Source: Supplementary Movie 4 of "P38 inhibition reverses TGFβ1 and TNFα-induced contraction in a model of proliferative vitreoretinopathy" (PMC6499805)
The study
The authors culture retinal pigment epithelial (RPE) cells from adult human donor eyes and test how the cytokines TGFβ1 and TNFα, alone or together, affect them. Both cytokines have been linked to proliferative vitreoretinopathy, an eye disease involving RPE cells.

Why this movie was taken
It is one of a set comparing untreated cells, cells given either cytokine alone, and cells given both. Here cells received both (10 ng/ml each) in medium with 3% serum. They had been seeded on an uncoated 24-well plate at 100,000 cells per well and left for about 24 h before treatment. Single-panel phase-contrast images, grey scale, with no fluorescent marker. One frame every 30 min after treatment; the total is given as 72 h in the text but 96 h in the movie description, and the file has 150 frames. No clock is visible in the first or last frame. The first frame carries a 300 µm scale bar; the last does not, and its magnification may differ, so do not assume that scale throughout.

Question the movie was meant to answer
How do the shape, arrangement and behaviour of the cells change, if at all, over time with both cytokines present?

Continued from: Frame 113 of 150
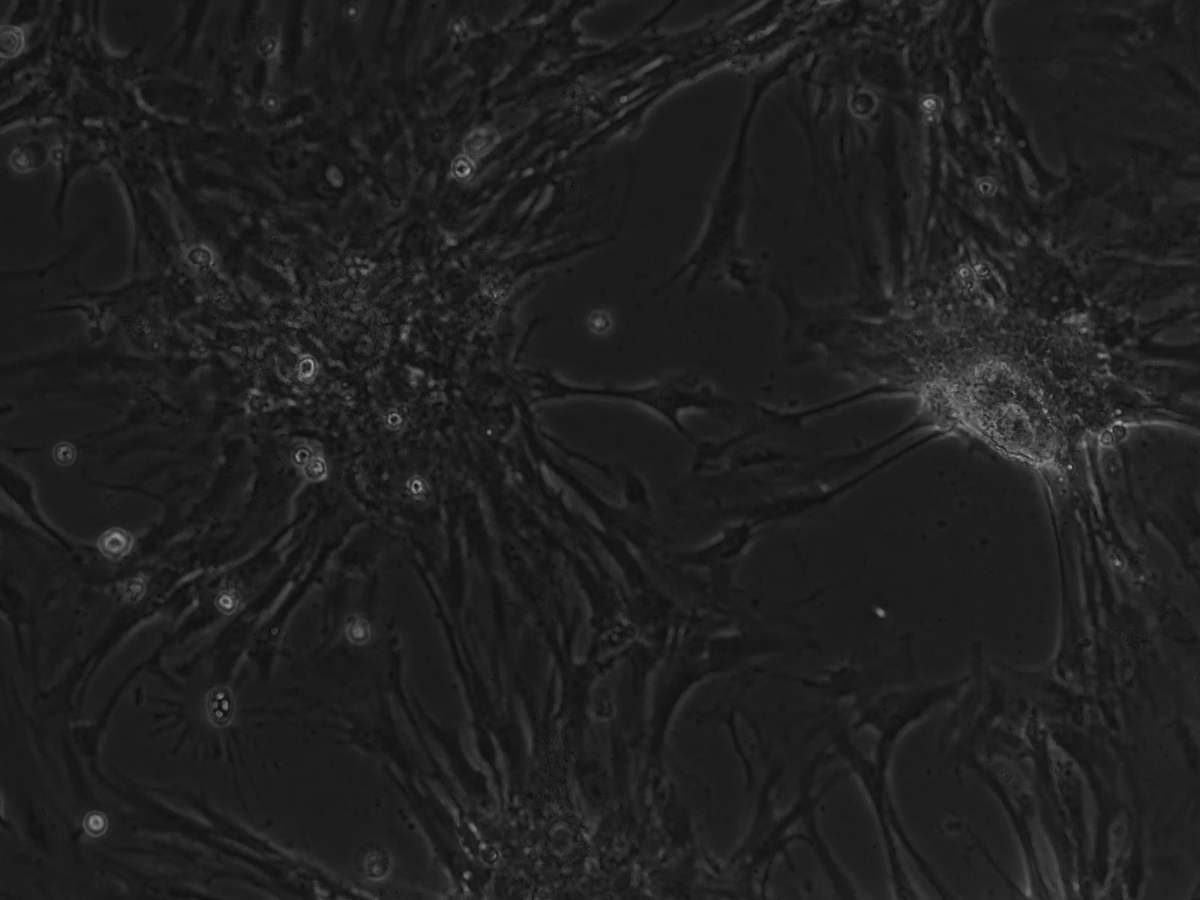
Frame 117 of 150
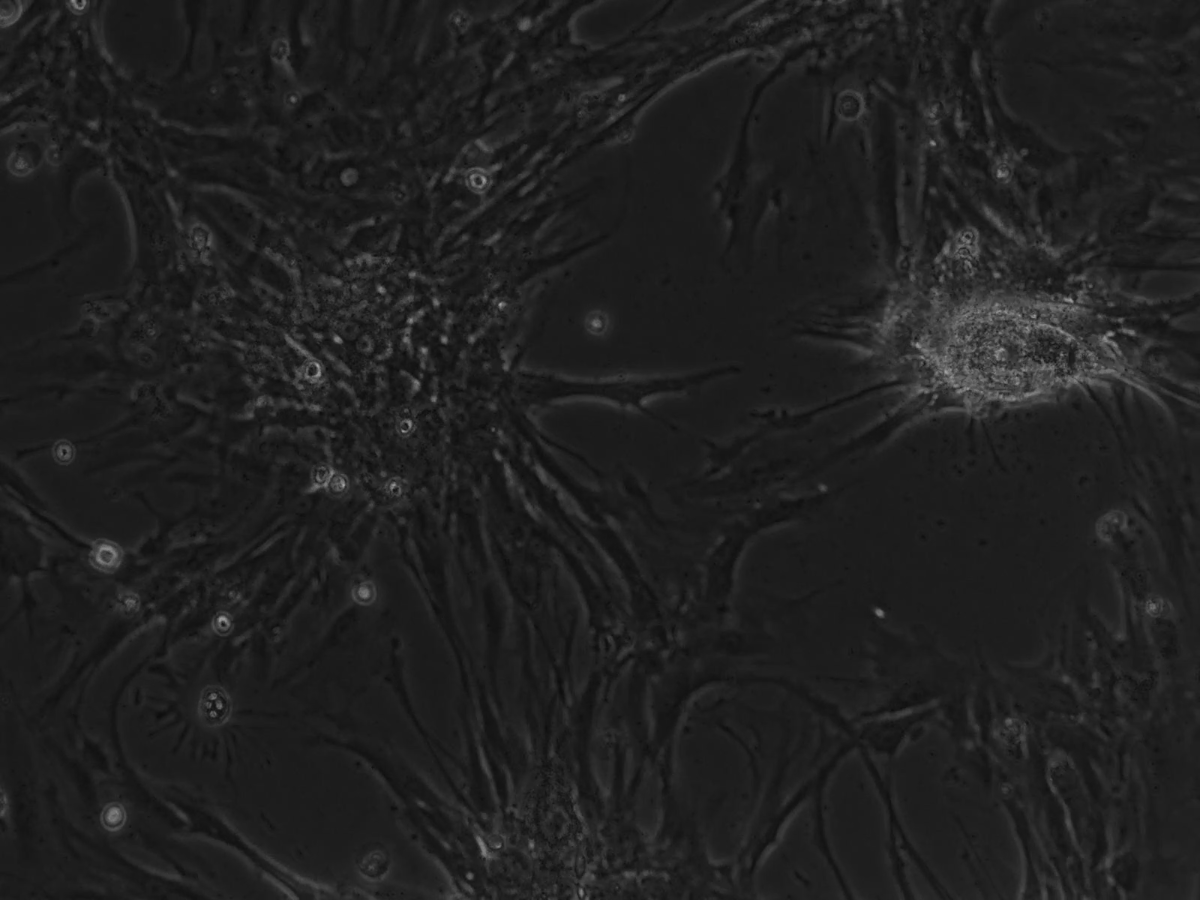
The second aster has now lost its lower cable too, leaving the mass held mainly from above and the sides. Between 56 and 57 h, the spindles below it draw into a narrow, bright-edged strand while the mass creeps away from the bare ground. By 57.5 h the strand is gone. The mass has jumped upward and rounded into a compact dome with short, fine threads below it, probably retraction fibres, while a rounded, bright cell tops the remnant on the other side. Retraction on both sides of the break suggests that the cable carried tension and parted along its length or at a cell contact, rather than only slipping at its far end. Each lost anchor probably concentrates actomyosin load on those remaining, so failure can spread.

The upper bridge to the patch has also parted, so its re-formation was brief, although spindles still link the nodes lower down. The patch itself stays broad and attached.

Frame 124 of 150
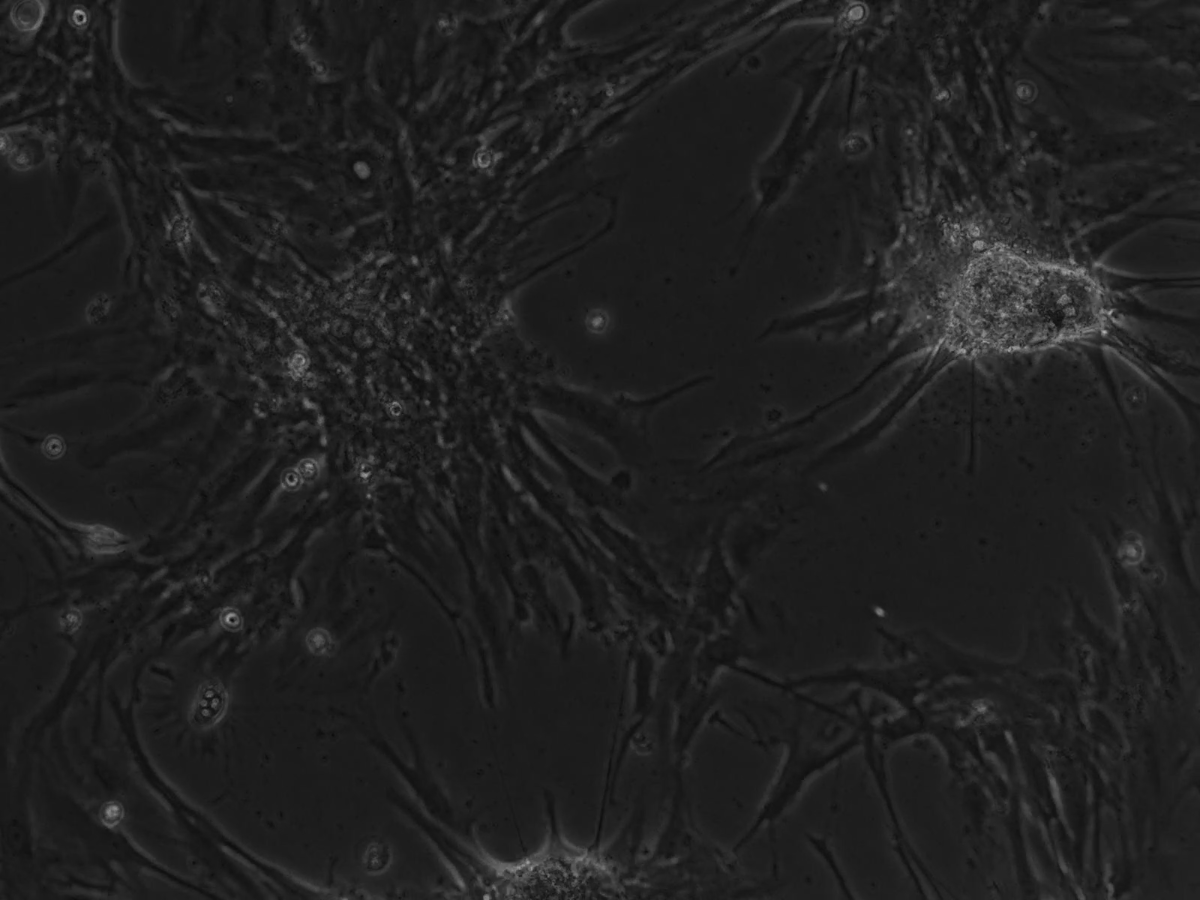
By about 61.5 h, the third focus below the patch is repeating the second aster's retraction: a contracting node pulls free along one side and recoils. The spindles joining it to the patch thin until about 60 h. By 60.5 h its upper edge is drawn into bright peaks where they attach, and an hour later it has pulled back to a compact, scalloped mass at the field's edge, held upward by a few fine threads. On the patch side, the spindles now end in free, tapered tips. Actomyosin pull overcoming adhesions or cell contacts fits this, and a failure away from the second aster suggests that tension builds within each node, not only by passing from one lost anchor to others.

The second aster creeps toward its upper anchors without snapping again, as a fine, probable retraction fibre lengthens beneath it. The patch looks denser but stays attached. Beside it, a bright round cell flattens into a lens around 61 h, so individual cells can still respread.

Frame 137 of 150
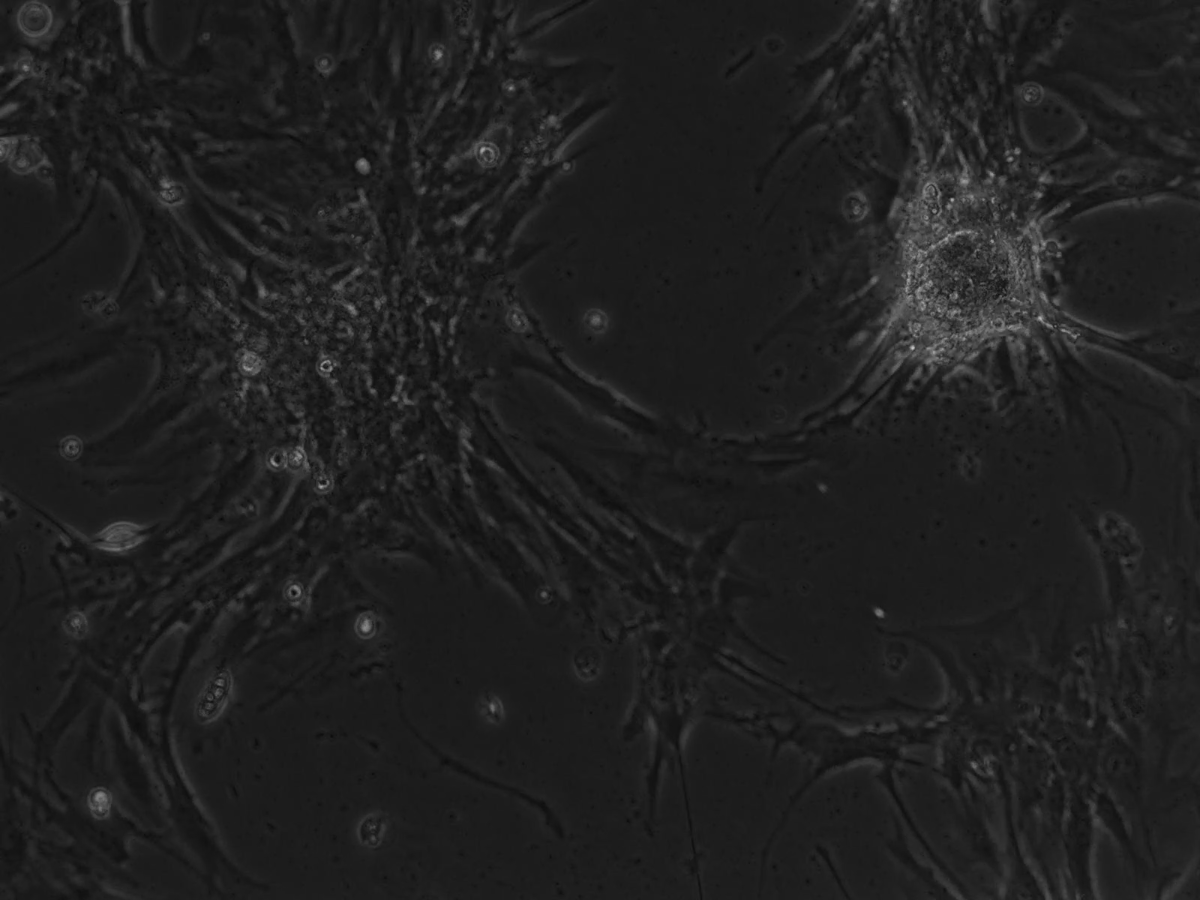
The RPE nodes keep compacting until about 68 h, but cells are also respreading and rebuilding links, so contraction is not one-way. The upper spindle band joining the patch to the tissue above the second aster parts between 63.5 and 65 h, leaving tapered tips and a clear gap. The third focus, meanwhile, slides along and then out of the field, with a fine thread still pointing after it. Both fit actomyosin pull exceeding local attachment.

The second aster rounds from a sideways dome into a smaller-cored mass, drawing in its outer side. From about 65 h, short processes or spindle cells fan from its lower edge onto the bare ground, so some cells there can still grip and spread. Spindles from aster and patch also meet and form a curved cable by 67 h; end-to-end crawling probably made the contact, and its smooth arc suggests tension. The patch narrows somewhat as its spindles bundle, yet stays anchored.

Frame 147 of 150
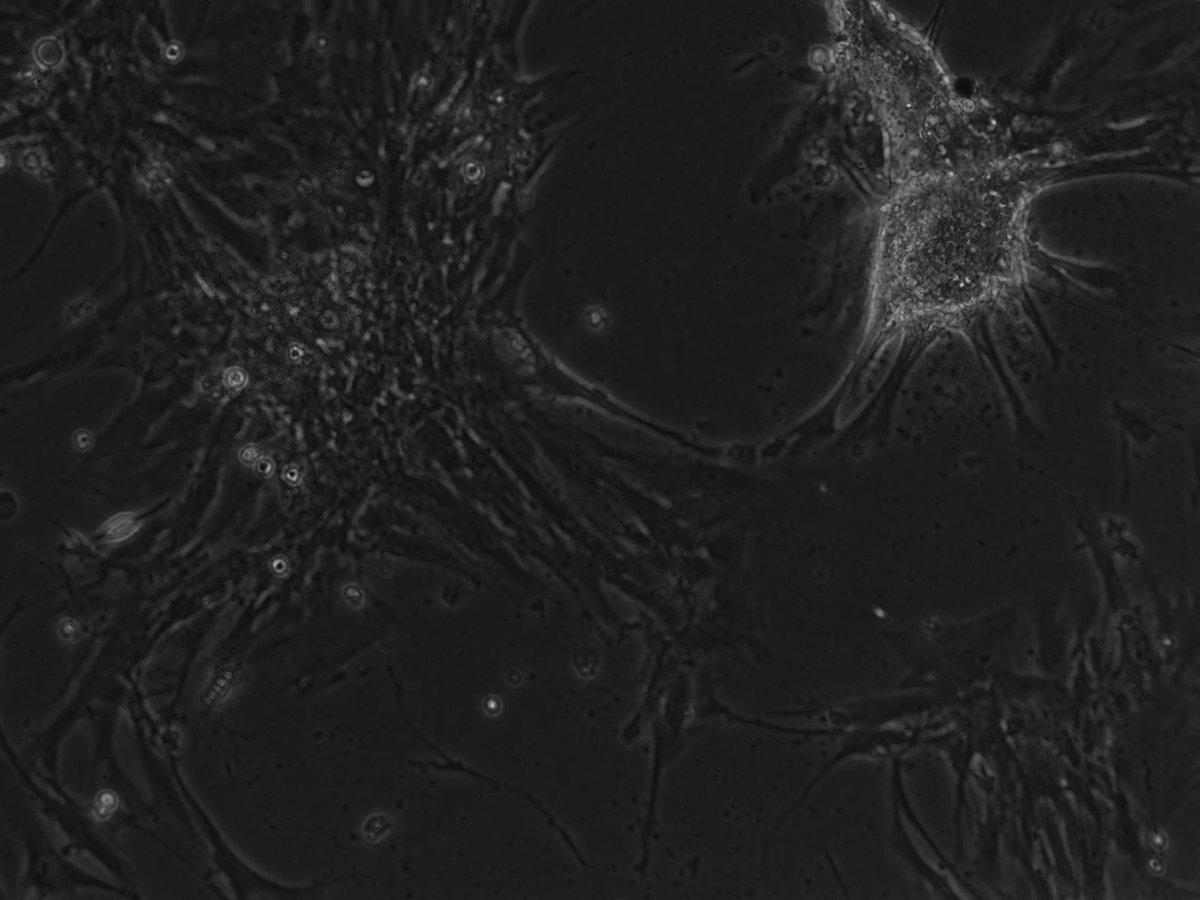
By about 73 h, the RPE cells above the second aster are giving way and joining its three-dimensional contraction. The mass rounds and shifts only slightly until about 72 h, although the band above it is already brightening near the field's edge. By 72.5 h that flat spindle band is drawing into a dense, bright mat while the aster's lower outer cable still reaches the field's edge. In the next 30 min the mat becomes a thick, granular, phase-bright neck with taut sides, and the cable disappears. The band therefore starts to lift first, and the cable is lost as the neck pulls taut; this fits actomyosin load being redistributed through a connected network, although adhesion weakening by itself remains possible.

The short processes at the aster's lower edge become fewer, longer legs with arched margins between them, so the respreading I noted earlier now also serves as anchorage under tension. The curved cable to the patch slims and smooths but holds. The patch stays broad and attached, so even after three days with both cytokines, detachment remains local and uneven.

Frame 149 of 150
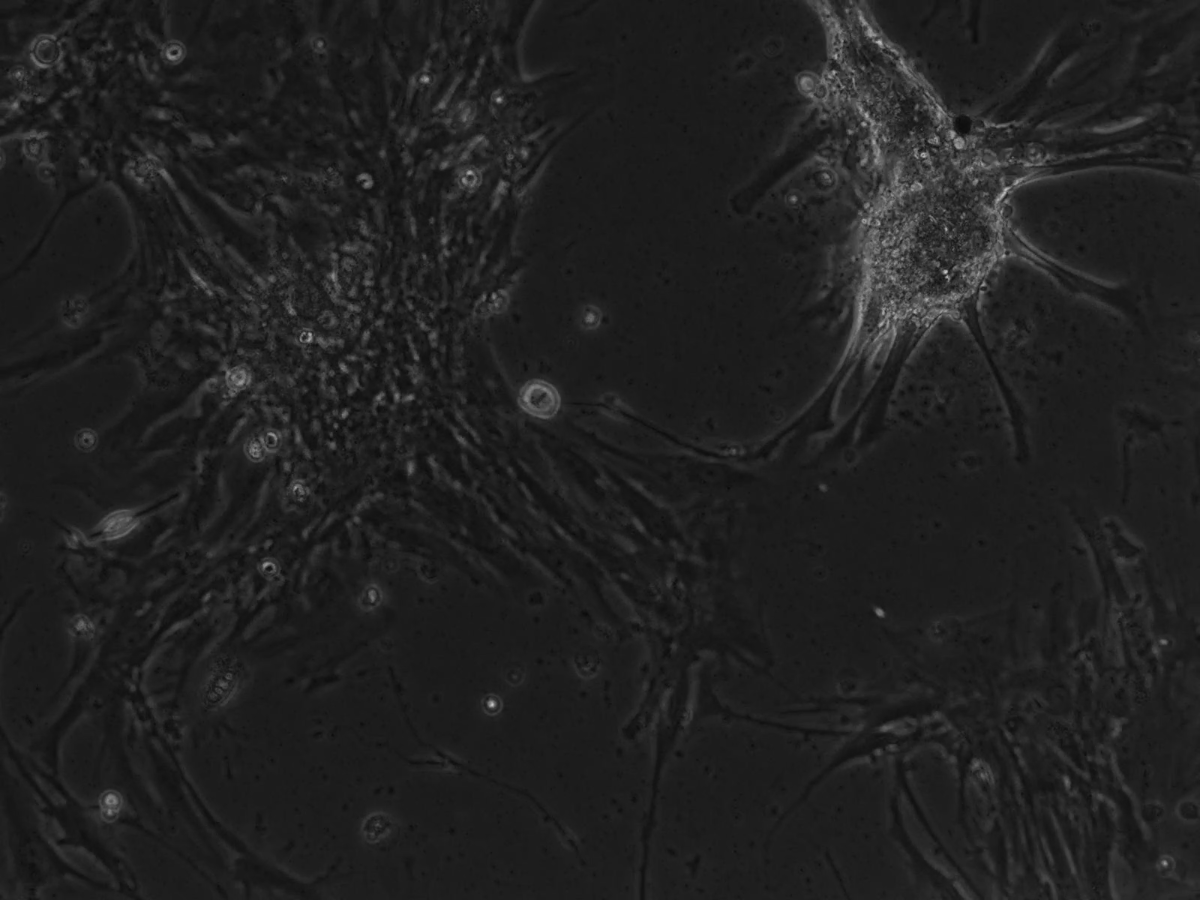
The cable between patch and aster loses its firm grip at the patch end by 74 h, as its broad end cell withdraws. That cell draws in its spread body to a bright oval within 30 min, then becomes a large, smooth sphere, leaving only a fine thread toward the rest of the cable. Mitotic rounding is possible, since a dark bar crosses its centre, but chromosomes are not resolved and no daughters appear; detachment under load would look similar. The cable I described as holding is therefore only as durable as its individual cells.

The aster keeps compacting, as its short legs merge or withdraw to leave fewer, longer ones with wider arches between. Its neck slims, and a dark particle on the neck's edge moves toward the core, suggesting that tissue is being pulled inward. Its surface becomes beaded, probably with rounded cells or blebs. The patch stays broad and attached.

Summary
RPE cells pull on one another and on their substrate; whether they align, gather or tear free depends on how that pull balances adhesion. At the start they were already spread and often spindle-shaped, with gaps between them. For about 16 h they crawled and switched shape individually, often reversibly, and a few probably divided (7, 10.5–11 and 29 h). From 8.5 to 23 h, aligned bands and cords formed and dissolved. By 31.5 h, spindles radiated from a vesicle-packed patch, and by 41 h a second aster had formed. Clear ground then opened between bundled cells, and a strand joining the nodes let go of the aster at 43 h. Around 55–56 h the aster's lower margin snapped back, leaving a thick mass, which lost a lower cable by 57.5 h; a third focus recoiled by 61.5 h. By 73–74 h the aster had drawn neighbouring cells into a thick neck, while the broad patch stayed attached. Slow gathering followed by sudden recoil probably reflects actomyosin tension exceeding adhesion. Some cells respread and rebuilt links throughout, so contraction was neither uniform nor one-way.

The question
With both cytokines present, the cells changed from a loose, flat layer (frame 1) through aligned spindles (frames 21 and 47) to contractile nodes joined by cables (frame 83). One node then became a partly detached, three-dimensional mass (frames 113 and 149). The movie answers clearly how arrangement and behaviour change over time. It answers shape only partly: spindles were present at baseline, so elongation alone does not show mesenchymal transition. In the companion movies, untreated cells and cells given either cytokine alone progressively filled their gaps and formed no such nodes over the same 74 h, whereas a second co-treated field formed rounded masses. That supports a combined effect, but from one field per condition, and the comparison fields began sparser. In ARPE-19 cells, TNFα with TGFβ2 is likewise reported to produce cellular aggregates (PMC8561846). Tension, matrix and signalling are inferred, not seen.

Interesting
The vesicle-packed patch became the first organising centre but never detached, whereas two other nodes did. Its cells might deposit matrix or grip more firmly. The third focus also gathered around a vesicle-laden cell yet tore free, so vesicles alone do not explain the grip. This is tentative from one patch; stain for fibronectin, vinculin and pigment, and replicate across fields.

Nodes failed by slow loading, sudden recoil and loss of further anchors (frames 109–124 and 143–149). Load sharing is likely, but local adhesion loss could start it. Laser-cut single cables, measure traction, and compare myosin inhibition with matrix or adhesion perturbation.

Single cells rounded and respread repeatedly, and the end cell of a cable became a sphere at 74 h (frame 149), weakening that link. Mitosis or overload could therefore break cables. I am confident of the rounding but not its cause; image live chromatin and actin, with a death marker, and test whether blocking division prolongs cable life.

